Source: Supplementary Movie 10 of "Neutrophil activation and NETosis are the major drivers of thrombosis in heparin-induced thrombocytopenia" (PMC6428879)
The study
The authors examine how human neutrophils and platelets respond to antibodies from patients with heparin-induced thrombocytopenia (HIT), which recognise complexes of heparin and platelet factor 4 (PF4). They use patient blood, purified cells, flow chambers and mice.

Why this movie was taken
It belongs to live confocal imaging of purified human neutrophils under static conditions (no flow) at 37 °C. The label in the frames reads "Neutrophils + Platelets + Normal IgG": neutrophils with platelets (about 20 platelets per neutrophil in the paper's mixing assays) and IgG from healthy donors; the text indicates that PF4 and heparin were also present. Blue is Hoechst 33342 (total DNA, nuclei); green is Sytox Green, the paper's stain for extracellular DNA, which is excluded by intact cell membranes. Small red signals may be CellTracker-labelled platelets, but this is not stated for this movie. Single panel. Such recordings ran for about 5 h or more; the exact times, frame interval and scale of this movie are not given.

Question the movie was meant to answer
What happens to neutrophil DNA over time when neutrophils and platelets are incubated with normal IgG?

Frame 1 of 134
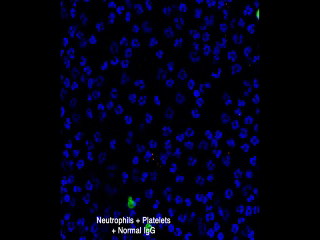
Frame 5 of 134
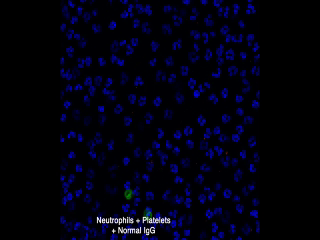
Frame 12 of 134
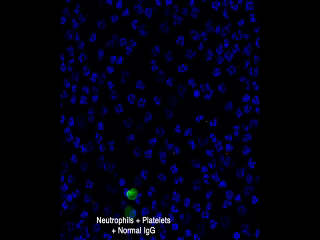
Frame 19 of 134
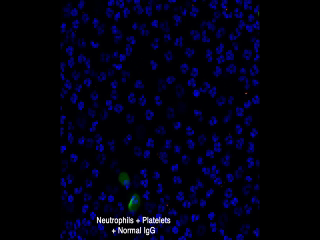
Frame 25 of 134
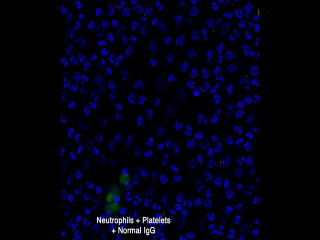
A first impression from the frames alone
Hoechst nuclei and Sytox signal may not come from the same culture. The notes found that the nuclei match those of the patient-IgG movie (Supplementary Movie 9) one for one in nearly every picture, while Sytox and red signals differ. Here 1 of 55 dissolving broad nuclei was followed by Sytox in place, no more than chance; in the patient-IgG movie it was 49 of 49. Intact neutrophils exclude Sytox, and a nucleus that swells and disperses should normally end with its DNA exposed. The many broad, dim nuclei without Sytox in the late frames therefore look like a mismatch of channels rather than a new state of swollen chromatin behind intact membranes. A combining error is one possible cause; the cause itself is not shown. It matters because the control's nuclear behaviour is then not shown at all.

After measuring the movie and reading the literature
Control movie reuses nuclei from patient-antibody movie
In 38 of 39 distinct images the blue nuclei of the normal-antibody control movie are the same pictures as in the patient-antibody movie, and their fading fits the patient movie's released DNA, so the swelling nuclei seen in the control very probably say nothing about normal antibody.

What could not be tested comes first: the raw recordings are unavailable, so the cause is unknown.

The control movie appears to show something odd. Many neutrophil nuclei lose their lobes, become broad and dim and disappear, yet few sites become Sytox-positive. Taken at face value this suggests swollen chromatin behind intact membranes. It does not survive comparison with the patient-IgG movie.

The nuclei are the same pictures. In 38 of 39 distinct images, the control's blue equals Movie 9's blue of the same rank at r 0.989-0.998; next-best matches reach 0.30-0.80. Living neutrophils crawl, and consecutive images within one movie agree only at 0.30-0.79, so separate cultures could not produce this. Movies 7 and 8 share no blue with each other or with Movie 10. Sytox objects differ.

Whose nuclei are they? When a neutrophil bursts, its Hoechst nucleus should fade where Sytox appears. To avoid colour bleed, each movie's Sytox was tested against the other movie's blue. Blue fell by more than 5 at 79 of 115 new patient-IgG sites, with the mean going from 20.5 to 8.8 against 22.0 to 21.0 at shifted sites. At 31 control sites there was no mean change; 8 fell and 6 rose. The patient-IgG relation peaks at zero lag and within 2 px of zero shift. The smaller control sample does not explain the difference: 0.04% of equal-sized patient subsets fall as low. In 5 of 8 pictured sites, a nucleus in the control's blue vanishes as patient-IgG Sytox appears (by eye). The blue very probably belongs to the patient-IgG culture, where swelling before release is ordinary NETosis (Neubert et al.).

Some results weaken this. Starting from lost broad nuclei, patient Sytox followed 7 of 10 and control Sytox 2 of 10, the latter above its 3% null. A looser detector gave 6 and 2 of 27, and its mean green rise did not separate the movies. The first reader's 49 of 49 and 1 of 55 were not reproduced.

The passages read do not mention this. Supplementary Fig. 6 repeats it: 16 of 22 nuclei in the normal 1 h panel coincide with the HIT panel after one crop shift. By eye, its platelet-free panels also look transposed relative to Movies 7 and 8.

The control's sparse Sytox may be genuine, and Fig. 5a's low normal-IgG curve is not contradicted. But this movie does not show the control's nuclear behaviour. Whether the merge affected any plotted ratio is unknown. A channel slip on merging is the simplest cause, and it is inference. As biology this is an artefact, scored low; its value is as a correction.

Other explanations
1. Blue was recorded with the control's Sytox and copied into Movie 9: against, blue loss follows Movie 9 Sytox at zero shift and lag; for, 2 of 10 and 2 of 27 coincidences with control Sytox above null. About 3-4%.
2. One field shown with rescaled green: excluded, Sytox objects differ in place (median r 0.022).
3. Swollen chromatin kept behind intact membranes under normal IgG: needs rival 1; about 1%.
4. Control green shifted, flipped or delayed against its own blue: shifts to ±30 px, three flips and ±8 images give no convincing match (largest 5.4 at (22,30) px, 961 tried). Larger displacements untested.
5. Compression bleed makes blues look alike: excluded by cross-movie tests and by Movies 7 and 8.
6. Blue belongs with neither Sytox series: against, the Movie 9 match.

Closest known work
PMC6428879 (source; opened): contains the duplication in Movies 9/10 and Supplementary Fig. 6; not commented on in passages read.
PMC6138659 (Neubert 2018; passages opened): nearest biology. Same: chromatin swells to fill the cell, then the membrane ruptures and DNA is released, as seen when this blue is paired with patient-IgG Sytox. Differs: PMA, LPS or ionophore, no HIT IgG. Nothing new in biology is left; what is left is the channel mismatch in this control.
PMC9441824 (VITT; abstract only): related antibodies trigger NETs; says nothing of these movies.
No correction found, in a search limited to titles and abstracts of open papers.

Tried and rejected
Correlation maps of Sytox with broad nuclei gave a zero-centred trough for the patient movie and no clear one for the control; the control has too few objects to lean on this. The looser vanishing-disc detector (27 events) also caught crawling intact nuclei and did not separate the movies by mean rise, so the onset-aligned test, with far more events, carries the argument. Red-channel matching was uninformative. Raw files could not be examined.

